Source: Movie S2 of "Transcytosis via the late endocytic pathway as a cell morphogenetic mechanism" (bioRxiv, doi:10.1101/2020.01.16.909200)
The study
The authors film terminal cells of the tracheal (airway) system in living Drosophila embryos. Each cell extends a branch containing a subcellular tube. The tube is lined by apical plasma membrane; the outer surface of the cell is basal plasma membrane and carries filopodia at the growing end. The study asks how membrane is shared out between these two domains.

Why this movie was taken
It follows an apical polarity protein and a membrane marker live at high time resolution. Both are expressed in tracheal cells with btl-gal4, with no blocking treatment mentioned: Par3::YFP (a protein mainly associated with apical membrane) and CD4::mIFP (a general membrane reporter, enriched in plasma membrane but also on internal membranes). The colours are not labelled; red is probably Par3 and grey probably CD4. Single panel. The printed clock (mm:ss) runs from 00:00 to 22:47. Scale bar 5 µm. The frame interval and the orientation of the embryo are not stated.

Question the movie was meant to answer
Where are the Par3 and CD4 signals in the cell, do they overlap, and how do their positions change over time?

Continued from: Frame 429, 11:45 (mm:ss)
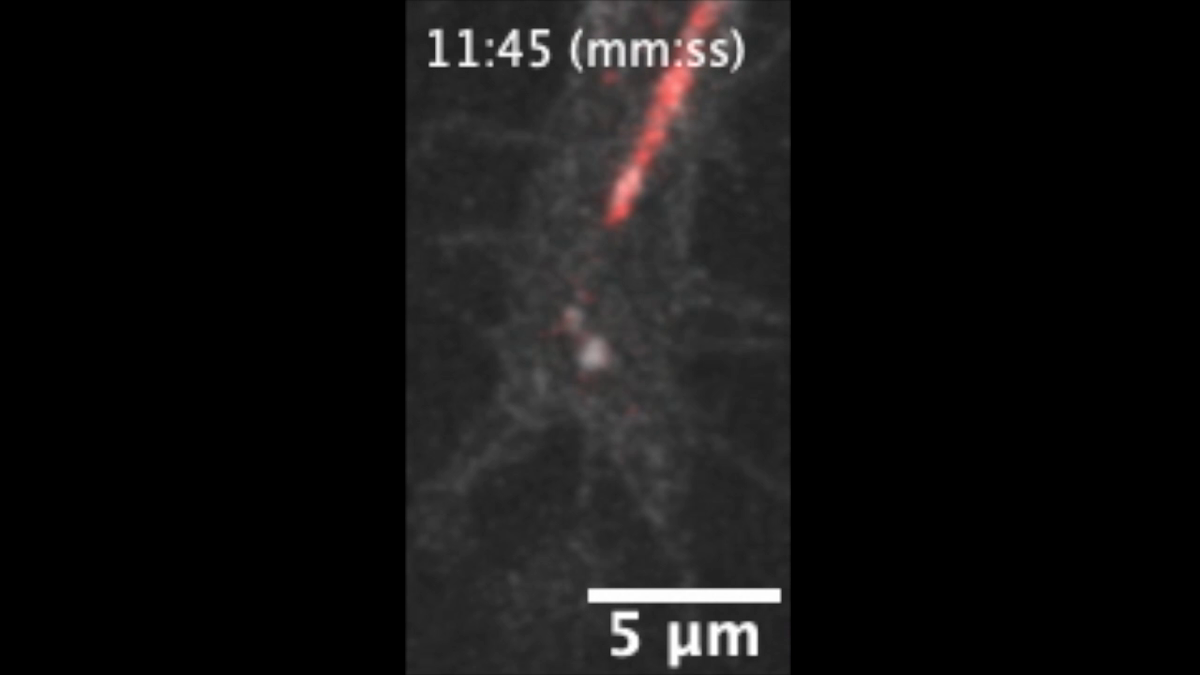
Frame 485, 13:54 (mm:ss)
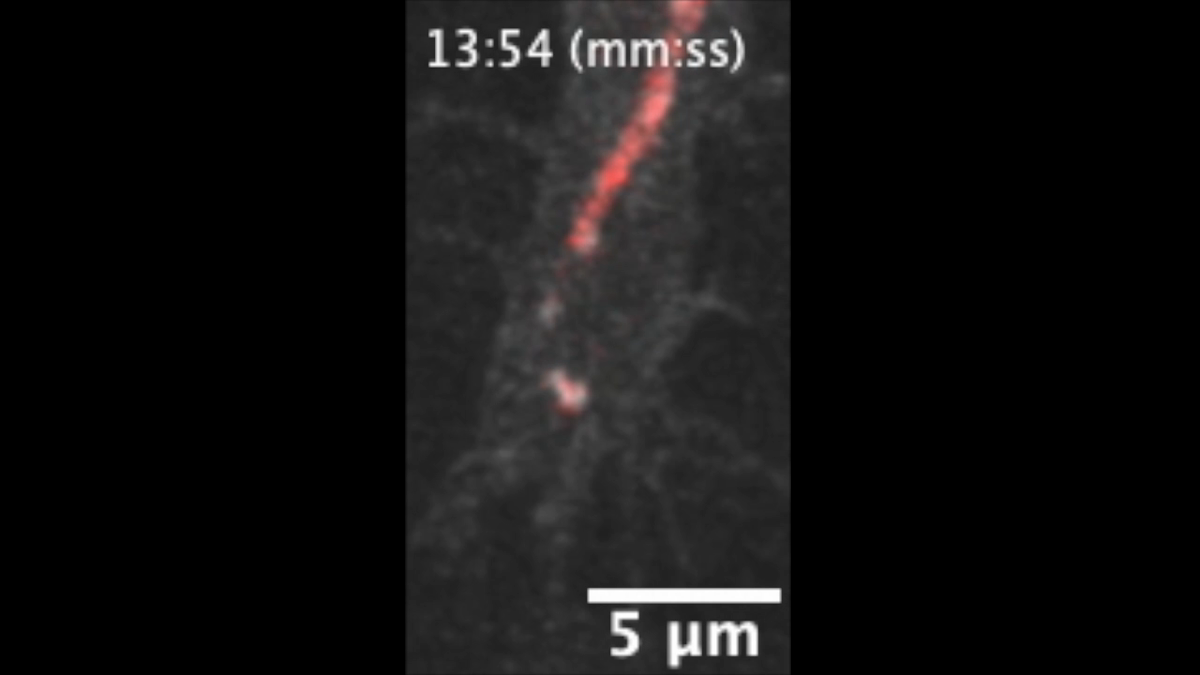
The cell shuttles small carriers between the tube front and the large CD4- and Par3-positive body, and late on the body takes on membrane. The small companion touches the body at 12:02, but by 12:11 two CD4 puncta lie nearer the tube and the body's CD4 has not risen; its weak Par3 had recovered by 11:53. The companion therefore probably turned back rather than fused. CD4 then caps the tube at 12:28 and 12:54, and CD4-rich, Par3-poor puncta occupy the gap, paired at 13:02 and 13:37, with one touching the body at 13:28. By 13:54 only one remains there, the body has a CD4-rich lobe facing the tube, and its CD4 is about a third brighter than before 13:20. Fusion of endocytic carriers into a late endosome would fit this late change. Overlap in depth, or tubulation of the body itself, remains possible.

The body first retreats about 0.5 µm, then advances about 1.5 µm from 12:28. The tube front regains about 1 µm after 13:02, but flank filopodia move forward by about half as much, so only part of this is growth. Basally, the Par3-poor arm thins by 13:54 and several slender filopodia now project from the front.

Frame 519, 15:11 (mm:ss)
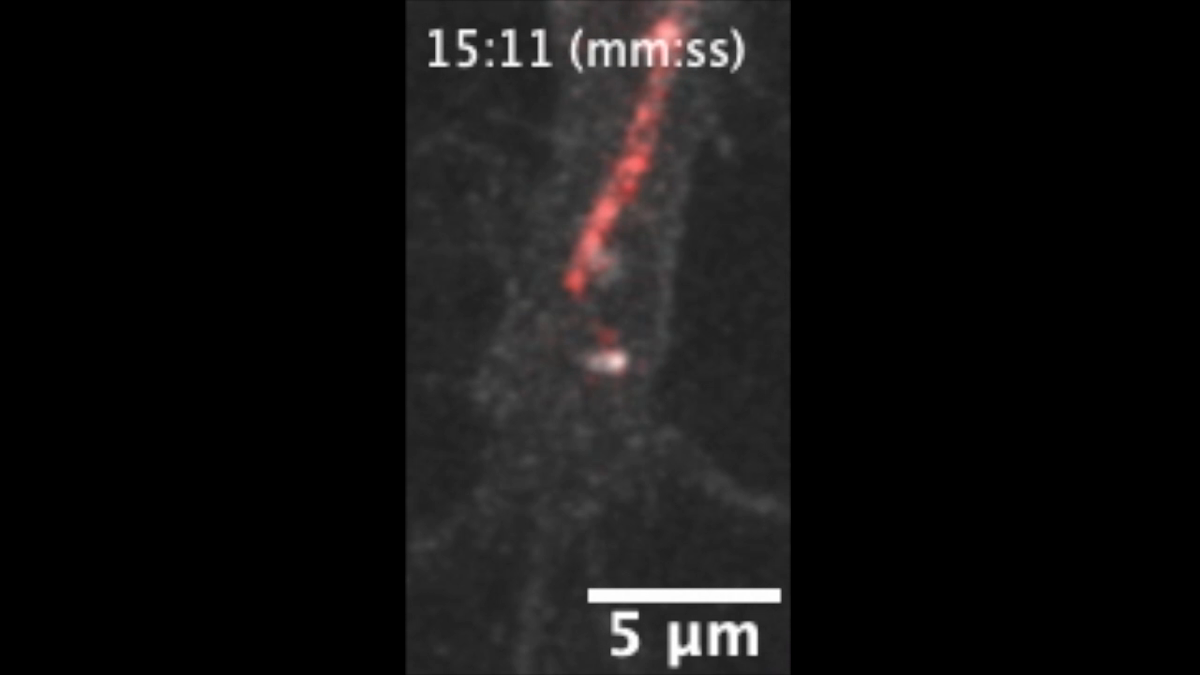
The cell brings its tube front and the large CD4- and Par3-positive body together from both sides, halving the gap from nearly 4 to about 2 µm. The tube gains roughly 1 µm, in steps with a small setback, while the body retreats nearly 1 µm, mostly by 14:54. Opposite movements exclude simple drift, although flank filopodia on the Par3 side also edge forward by 0.2–0.7 µm.

Membrane between them is reorganised. The isolated CD4 punctum is lost by 14:20, as a CD4 spot with a faint tail appears beside the tube tip. At 14:37 two CD4 puncta lie ahead, the farther one only about 1 µm from the body. By 14:45 it is gone from there, the body is no brighter, and a ring-like CD4 structure sits by the tip; this stretches ahead at 14:54, then lies alongside the tube by 15:11. The punctum probably turned back rather than fused, which again suits shuttling more than one-way transfer. A Par3 spot is at the tip at 14:45, about 1 µm ahead at 14:54 and next to the body by 15:03–15:11, suggesting an apical carrier leaving the tube, if it is one object. Exchange in both directions, or short-lived tube extensions, would fit.

Basally, the fan of filopodia thins, leaving a long one forward and another from the flank.

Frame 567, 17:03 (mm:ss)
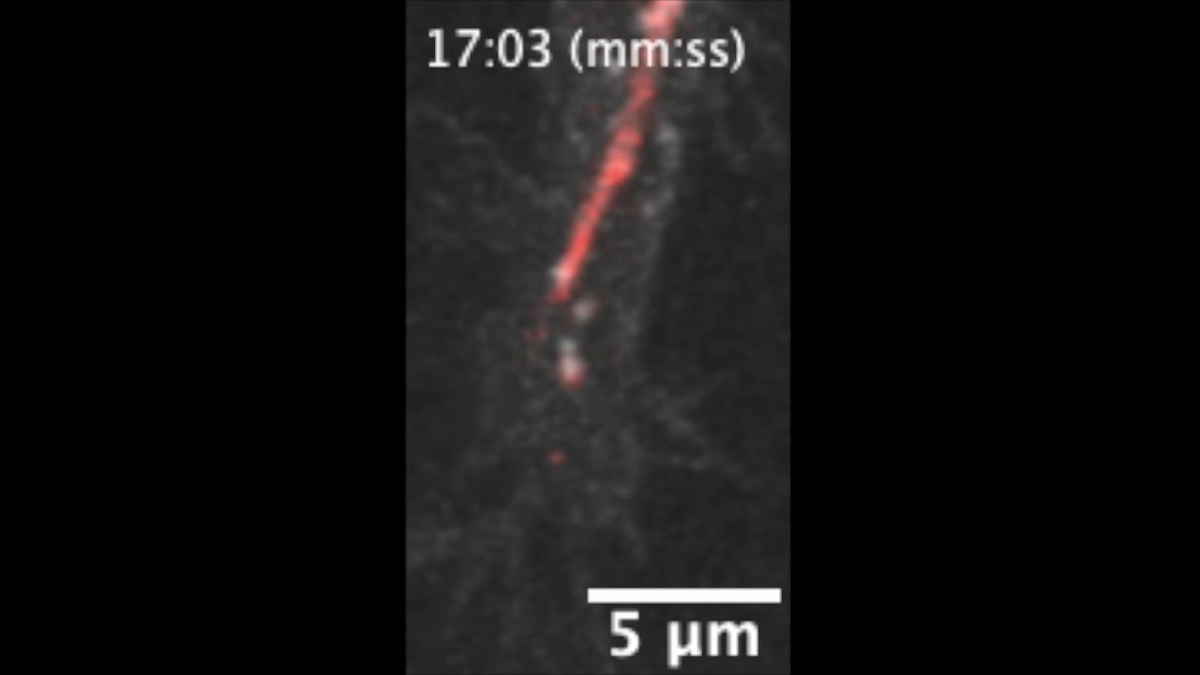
The cell keeps CD4-rich membrane docked around the tube front while Par3 also appears on a separate, forward-moving structure. A small, CD4-poor Par3 spot, beside the large body at 15:46, lies progressively farther ahead and reaches the fork region by 17:03, covering roughly 1.7 µm at a fairly even pace. It may be an apical carrier or a Par3 cluster on a cytoskeletal track. Whether it is the spot seen between tube and body at 15:28 is uncertain.

The body itself barely advances but is two-lobed from 15:28 and turns, ending with its Par3-richer lobe toward the fork and a CD4-rich lobe toward the tube. This favours joined or clustered endosomes over one uniform vesicle.

CD4 puncta linger beside the tube tip until 16:37; at 17:03 one lies between tube and body, consistent with a carrier leaving, though no transfer is visible. The tube gains about 0.7 µm, then gives back most of it as its kink straightens. Basal filopodia fan out most clearly around 16:03, then become less distinct.

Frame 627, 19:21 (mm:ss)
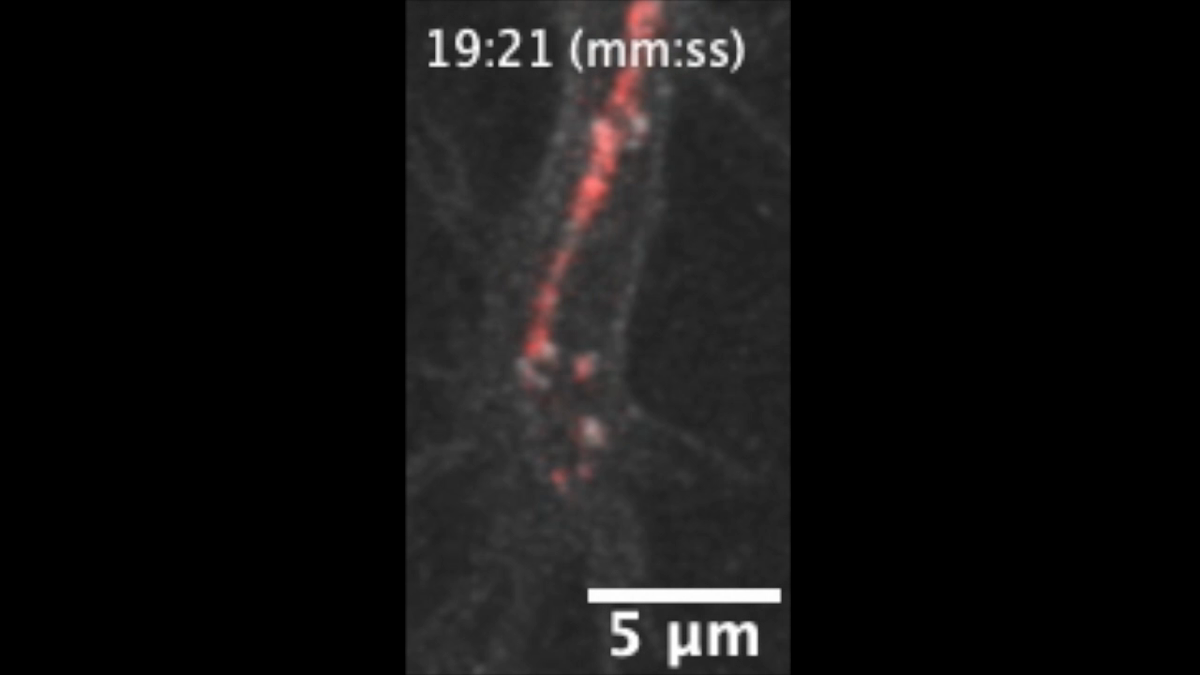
The cell's tube front and the large CD4- and Par3-positive body come together, then part with membrane rearranged. The body first drops back almost to the tip, where CD4 puncta form a chain at 17:29, moves about 2 µm ahead by 18:12, then lies about 1 µm back at 18:29; from 18:46 to 19:03 it forms a bent chain joined to the tip. By 19:21 the tip carries a hook of CD4, with a Par3-rich spot beside it and a mixed body about 2 µm ahead. Endosome docking followed by fission would fit, and membrane could pass either way; overlap in depth could mimic contact. The tube tip advances about 1.5 µm, slowly until 18:29, then faster, with a small final setback; its bright bulge also shifts forward about 0.6 µm, so part of this may be stretching or bulk displacement.

A CD4 punctum on the flank runs about 4 µm toward the tip between 17:55 and 18:12. After 18:20 it lies progressively farther back toward the cell body, by over 5 µm in 26 s, then appears about 2 µm nearer the tip at 18:55. If this is one object, it travels at about 0.2 µm/s both ways, suggesting opposing microtubule motors. The distal Par3 spots advance, then fall back, which argues against steady forward delivery.

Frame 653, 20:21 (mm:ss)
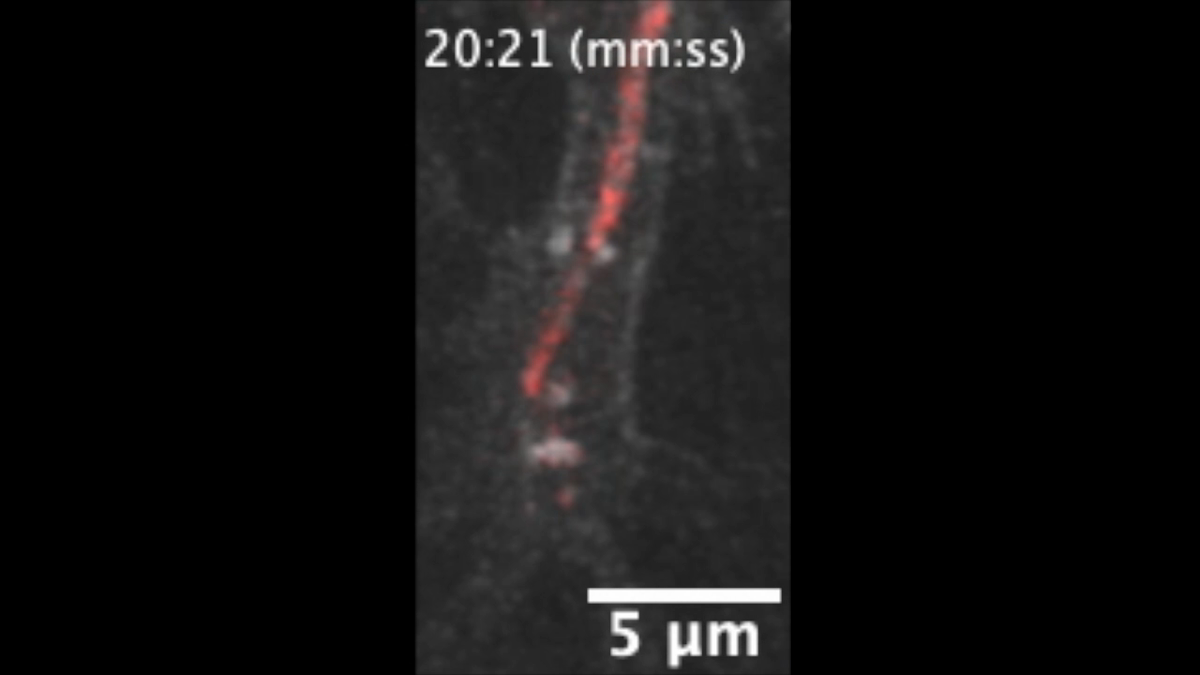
The cell holds its tube front in place while a CD4-rich piece of membrane leaves the tip and joins the mixed body ahead. Relative to the filopodium base on the flank, the tube barely grows: its late gain of about 0.7 µm is shared by that base, so it is bulk displacement.

The CD4 hook at the tip rounds into a punctum by 19:29, lies about 1.5 µm ahead by 19:38, drops back by 19:55, then sits beside the body at 20:04. At 20:21 the body is one broad structure, consistent with carrier fusion or tight docking. This strengthens the tube-to-body transfer I had weakened at 15:11, although overlap in depth remains possible. The Par3–CD4 spot beside the tip merely shuttles back and forth.

Behind the tip, paired CD4 puncta appear successively nearer it from 19:46 to 20:04, roughly 3 µm in 18 s, then farther back at 20:21. If they are the same objects, transport along the tube is bidirectional, probably on microtubules, like that of the flank punctum in my last note.

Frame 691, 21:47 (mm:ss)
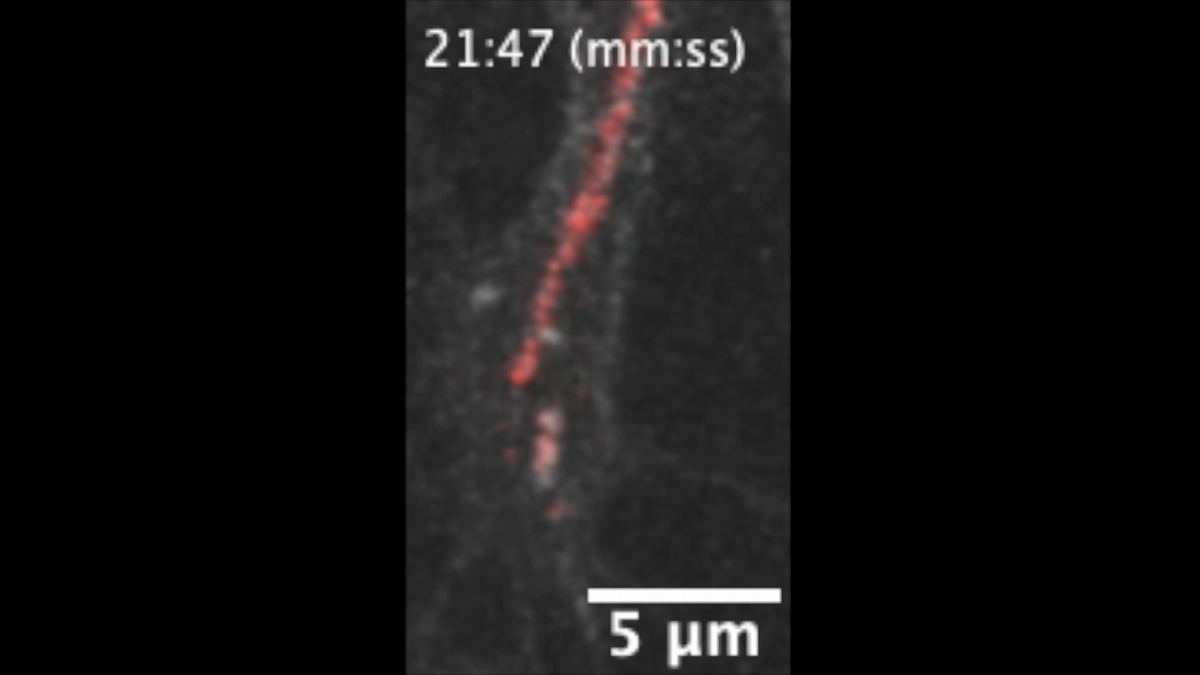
The cell keeps its tube front almost still while it rearranges the membrane compartment ahead. By 20:29 the broad body opens into an arc, and from 20:47 to 21:12 it resolves into several CD4-rich lobes. The Par3–CD4 spot beside the tip lies ahead of it by 21:04, and by 21:47 the pieces form a chain along the branch. This favours a cluster of tethered endosomes, perhaps exchanging membrane, over the completed fusion I considered at 20:21, although rotation of one lobed compartment could look similar. The tip falls back about 0.5 µm, then regains part of it.

Behind the tip, the paired CD4 puncta part company. One stays against the tube and creeps about 2 µm toward the tip. The other apparently runs back nearly 3 µm, returns by 21:12, then lies about 1.5 µm off the tube near the flank. If these are the same objects, probably only the first remains coupled to the tube or its microtubules; neither visibly fuses with a surface.

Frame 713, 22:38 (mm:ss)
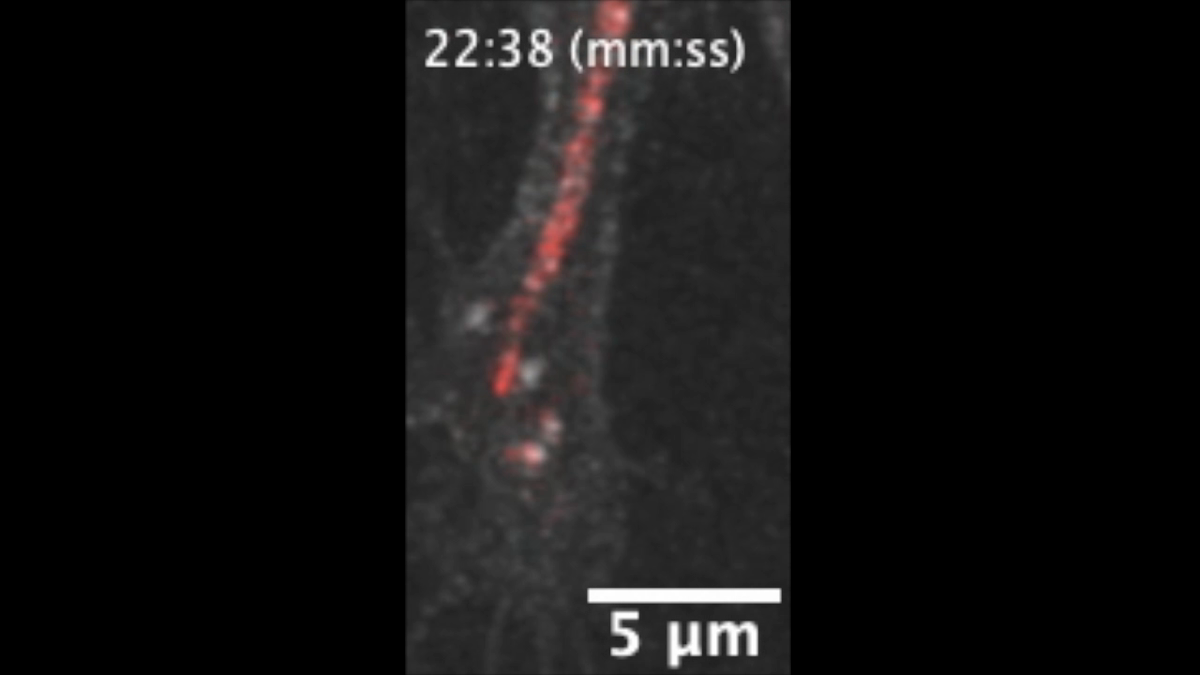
The cell keeps exchanging, or at least shuffling, CD4-rich carriers around a tube front that gains no real ground. The tip stays level until 22:13, then shifts about 0.5 µm forward; the tube's bulge and the flank filopodium base shift too, so this is bulk displacement.

The flank punctum runs nearly 2 µm forward by 22:04, pauses level with the tip, then lies over 1 µm back by 22:38. Reversal away from the tube suggests that it still travels on cytoskeletal tracks, so I was too quick at 21:47 to call only its partner coupled.

At 22:13 the chain ahead loses its tube-side lobe just as a second punctum, carrying some Par3, appears beside the tip; by 22:21 a similar piece is about 1 µm farther ahead, near the body. Shuttling of one endosome would fit, as would brief splitting of the tip punctum. By 22:38 CD4-rich membrane still sits beside the tip and two mixed pieces lie ahead, favouring a dynamic cluster over stable fusion. The distal Par3 spot has faded.

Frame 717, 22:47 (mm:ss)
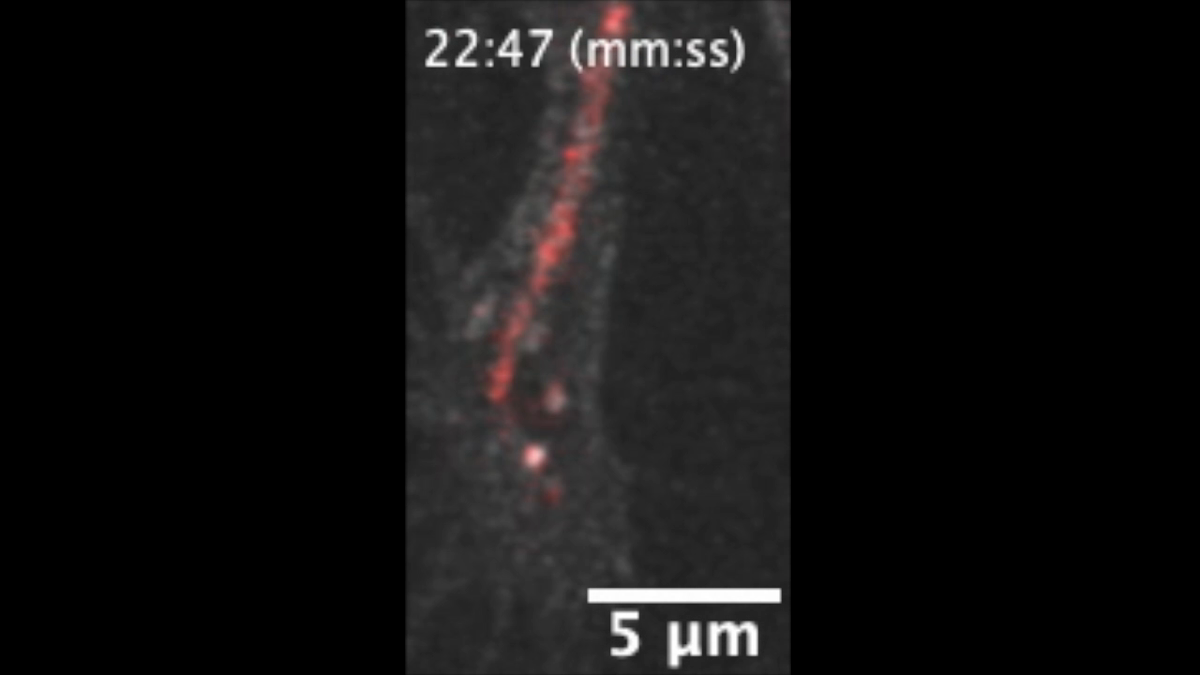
The cell ends the movie still moving its CD4-rich endosome-like pieces independently while the apical tube front holds its position. Within 9 s the CD4 punctum beside the tip lies nearly 1 µm farther back and is dimmer, and the nearer mixed piece drops back by about 0.7 µm. The farther piece stays put but becomes compact and round, strong in both markers. Separation of the two pieces supports a loose cluster over one fused compartment, and motor-driven shuttling is the likely cause.

The far piece loses its Par3 tail as a small, CD4-poor Par3 spot appears about 1 µm ahead. The tail may have moved there, or the distal spot I called faded may only have left focus.

Across the movie, Par3 marks the tube steadily and overlaps CD4 on mobile bodies ahead, while many CD4 puncta and the basal surface carry little Par3. This fits endosomal traffic linking the two membrane domains, but neither marker shows net transfer.

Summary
The tracheal terminal cell extends a branch while a Par3-lined tube grows inside it, so its apical and basal membranes must expand together. At 00:00 the tube front ends well behind the branch tip, and filopodia explore from the basal surface. The apical front then moves in bouts: it gains 2–2.5 µm by 03:09, slips back, and gains about 2 µm between 06:18 and 08:53. Its apparent retreat by 13:02 is matched by the flank filopodia, so the whole branch is displaced. Its longest advance, about 2.7 µm from 13:02 to 15:54, includes roughly 1 µm of such displacement; another 1–1.5 µm follows after 17:30, and little real growth after 19:21. The apparent total is about 7 µm.

From about 05:26 CD4-rich bodies carrying Par3 recur ahead of the tube, splitting and regrouping until one compact body forms by 08:27. It travels to the fork by 10:45, falls back at 11:45, appears two-lobed from 15:28 and touches the tube front from 18:46 to 19:03. By 22:47 separate pieces remain. CD4 puncta also shuttle beside the tube. In other work, Rab-dependent membrane traffic shapes these cells and their tubes (PMC7056964); the bodies are probably endosomes within such traffic. A companion recording of a cell labelled with CD4 alone also shows a bright body ahead of the tube, so added Par3 is not needed to form them.

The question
Partly. Par3 is strongest along the tube throughout (00:00, 11:45, 22:47). CD4 outlines the basal surface and filopodia (00:00, 04:43), follows the tube and marks internal puncta. The signals overlap along the tube and on mobile bodies ahead of it (19:21, 22:47), whereas the basal surface and many CD4 puncta carry little Par3. The bodies change position relative to the tube, moving toward the fork and back, so drift alone cannot explain them. This fits membrane from an apical source entering endosome-like compartments, but Par3 could also be recruited to them directly. The movie does not show whether that membrane reaches the basal surface: no fusion is visible, compartments are unidentified, and overlap in depth can mimic contact.

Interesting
1. CD4-rich hooks and puncta form at the tube front. Some turn back (12:11, 14:45), but one appears to join the mixed body (19:21–20:21), and the body's CD4 rises by about a third as a neighbouring punctum is lost (13:37–13:54). The front may be a site of apical endocytosis feeding a late endosome. Confidence is moderate for the association, low for transfer. Rab5 and Rab7 markers, photoconverted apical membrane and temperature-sensitive dynamin could test this.

2. CD4 puncta appear to run along the branch and reverse, at roughly 10–14 µm/min over successive views (17:55–18:46, 19:46–20:04), with one apparent step of 3 µm in 9 s (20:38–20:47). Opposing motors on microtubules could explain this. Confidence is moderate because identities between frames are inferred. Faster volumetric imaging with a microtubule marker, plus acute depolymerisation or dynein and kinesin disruption, would test it.

3. Small, CD4-poor Par3 spots lie ahead of the tube and mixed body (17:03, 19:21, 22:47). They could be apical carriers, thin tube precursors or Par3 clusters without much membrane. Confidence is low, since dim membrane may be missed. A second apical marker, a lumen label and correlative electron microscopy could distinguish these.

